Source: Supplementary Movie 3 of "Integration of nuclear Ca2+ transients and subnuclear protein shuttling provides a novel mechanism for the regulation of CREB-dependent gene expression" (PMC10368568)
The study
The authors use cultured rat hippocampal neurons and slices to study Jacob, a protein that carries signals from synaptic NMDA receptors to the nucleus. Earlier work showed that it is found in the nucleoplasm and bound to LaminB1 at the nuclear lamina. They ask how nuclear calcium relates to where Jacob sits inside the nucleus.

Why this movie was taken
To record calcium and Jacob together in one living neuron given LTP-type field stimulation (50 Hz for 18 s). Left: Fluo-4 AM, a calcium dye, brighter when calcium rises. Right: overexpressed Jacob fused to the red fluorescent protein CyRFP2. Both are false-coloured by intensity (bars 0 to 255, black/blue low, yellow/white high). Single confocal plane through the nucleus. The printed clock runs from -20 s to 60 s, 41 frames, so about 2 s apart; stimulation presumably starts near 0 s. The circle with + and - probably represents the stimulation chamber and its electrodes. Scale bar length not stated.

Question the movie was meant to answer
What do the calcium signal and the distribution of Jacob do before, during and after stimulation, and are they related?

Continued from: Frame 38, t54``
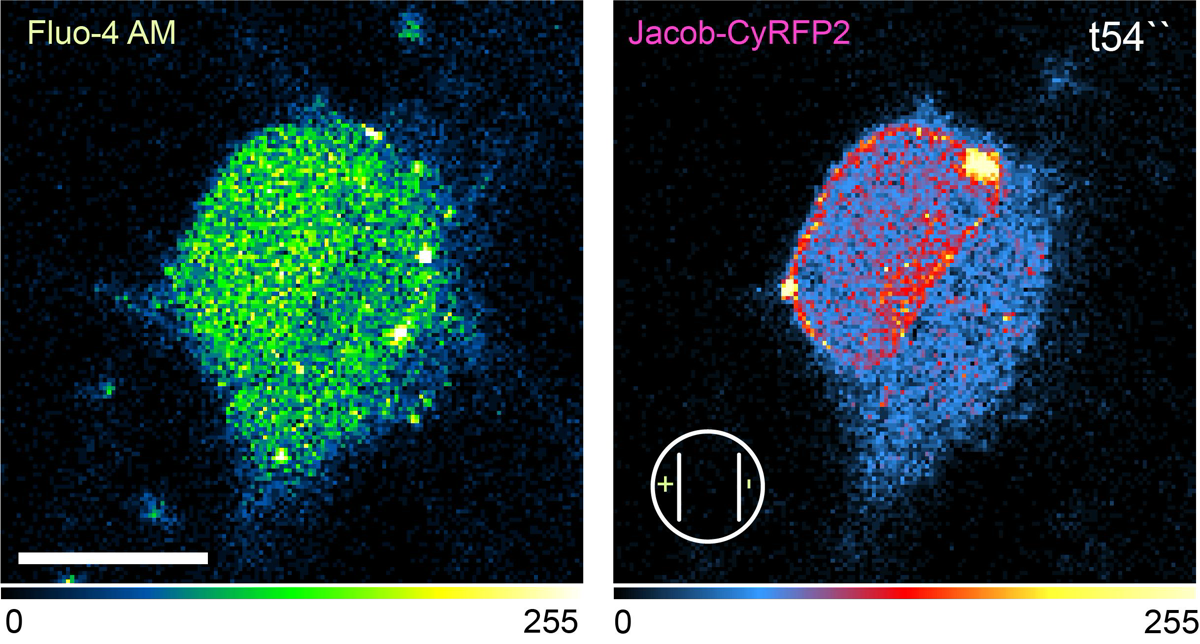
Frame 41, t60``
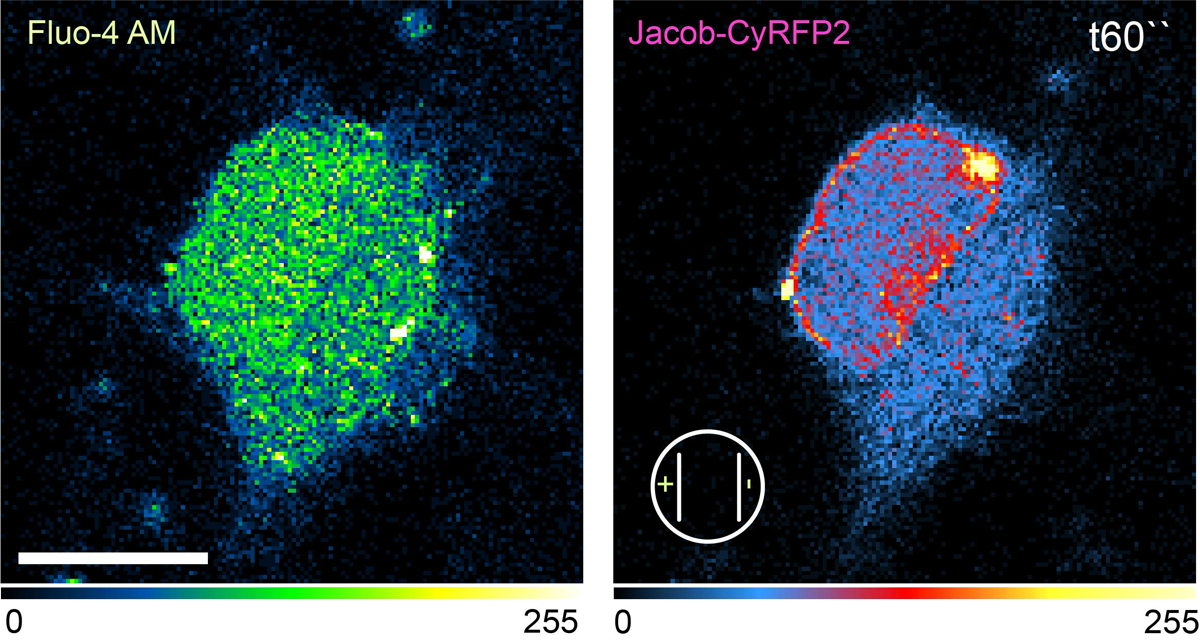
The neuron ends the recording with cytoplasmic calcium almost back to rest and nuclear calcium still being cleared slowly. Nuclear Fluo-4 eases slightly from 54 to 60 s and stays about half above its resting level, while the soma is within about a tenth of its own. Jacob's rim stays closed around the nucleus with the cytoplasm-facing band beside it, both fading slightly together with the nucleoplasm, as bleaching would produce. Jacob's recovery is incomplete: the rim has regained a little over half of its lost contrast, the band about a third, and the nucleus remains richer in Jacob relative to the cytoplasm than before the train. Imperfect refocusing could account for part of this, more likely for the band than for the nucleoplasm.

Across the movie, Jacob left the lamina as calcium surged, stayed in the nucleoplasm while calcium was high, and partly rebound as it fell, with no cytoplasmic loss to match the nuclear gain. This fits a reversible, calcium-sensitive switch between two nuclear pools, perhaps through weakened LaminB1 binding. One neuron shows only correlation: blocking nuclear calcium or NMDA receptors would test cause, and other activity-driven signals, such as phosphorylation, could contribute.

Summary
In this neuron, calcium from firing reaches the nucleus and appears to control how Jacob divides between a lamina-bound and a free nuclear pool. From -20 to 0 s, calcium was low and Jacob lined the nuclear rim and a cytoplasm-facing envelope band. By 2 s of the 50 Hz train, calcium had flooded the soma and saturated nuclear Fluo-4, and about half of Jacob's excess at rim and band was gone; nearly all was gone by 6 s as the nucleoplasm almost doubled. Calcium probably entered through NMDA receptors and voltage-gated channels and reached the nucleus through its pores. Cytoplasmic calcium drifted down during the train, but Jacob stayed nucleoplasmic through 22 s, after the train had ended. Calcium then dropped abruptly in processes, soma and nucleus between 26 and 28 s, and Jacob began rebuilding its rim, nearly continuous by 34 s. By 60 s somatic Fluo-4 was close to rest and nuclear Fluo-4 was still raised, while Jacob's rim contrast was only a little over half restored and the band about a third.

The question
Jacob leaves the lamina for the nucleoplasm when nuclear calcium surges, stays there while it is high, and partly returns as it falls. The movie answers the descriptive part clearly: compare -20 s with 2 and 6 s for release, 22 s for persistence, and 28, 34 and 44 s for return. Cytoplasmic Jacob did not fall as the nucleus brightened, which favours redistribution within the nucleus over import; the gain in this plane probably includes protein from the lamina above and below. A second neuron recorded by the same authors repeatedly loses and rebuilds its Jacob rim with no stimulation marked, so the reversibility is not unique to this cell, but calcium is not shown there. The causal part is answered only partly. Both signals changed within one 2 s sample, Fluo-4 saturation hides the nuclear peak and early decline, and this is one neuron without a calcium block or unstimulated control showing both signals. A focus drift from early in the train, partly reversed from 36 s, also complicates the clump, the band and the later recovery.

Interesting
Release is faster than resting exchange. Here the lamina lost nearly all its excess Jacob within 6 s, whereas in the authors' bleaching recording of another neuron, bleached rim patches regained at most about half their lost signal in 20 s. Calcium may therefore speed unbinding rather than merely prevent rebinding. I am moderately sure, because the bleached nucleoplasm also limits that recovery. Bleaching the rim during a calcium rise would test it.

Calcium persisted for about 8 s after the train and then fell in all compartments at once. Continued firing that suddenly stopped could explain this, as could slow clearance combined with a saturated dye. I am sure of the step, unsure of the cause. Voltage recording, or blocking synaptic transmission after the train, would test it.

Jacob's return roughly matched the first half of the visible nuclear Fluo-4 decline, then stalled from about 38 s while Fluo-4 kept falling. Residual calcium, slow sites or incomplete refocusing could each explain the remainder. I am fairly sure recovery was incomplete in this plane, less of why. Longer z-stacks with labelled LaminB1 and a low-affinity nuclear indicator would test it. The acute release also contrasts with earlier work, where 30 min of NMDA-receptor block reduced Jacob at the envelope [PMC7802242]: sustained activity seems to supply the lamina pool that a calcium surge briefly frees.

The saturated clump at the rim persisted when the neighbouring lamina pool dispersed; its later shrinkage and return follow focus. It may be a calcium-insensitive aggregate, and the two Jacob-poor pockets nucleoli or envelope folds. I have low confidence in these identities. FRAP of the clump, nucleolar and lamin markers, and staining of endogenous Jacob would help.

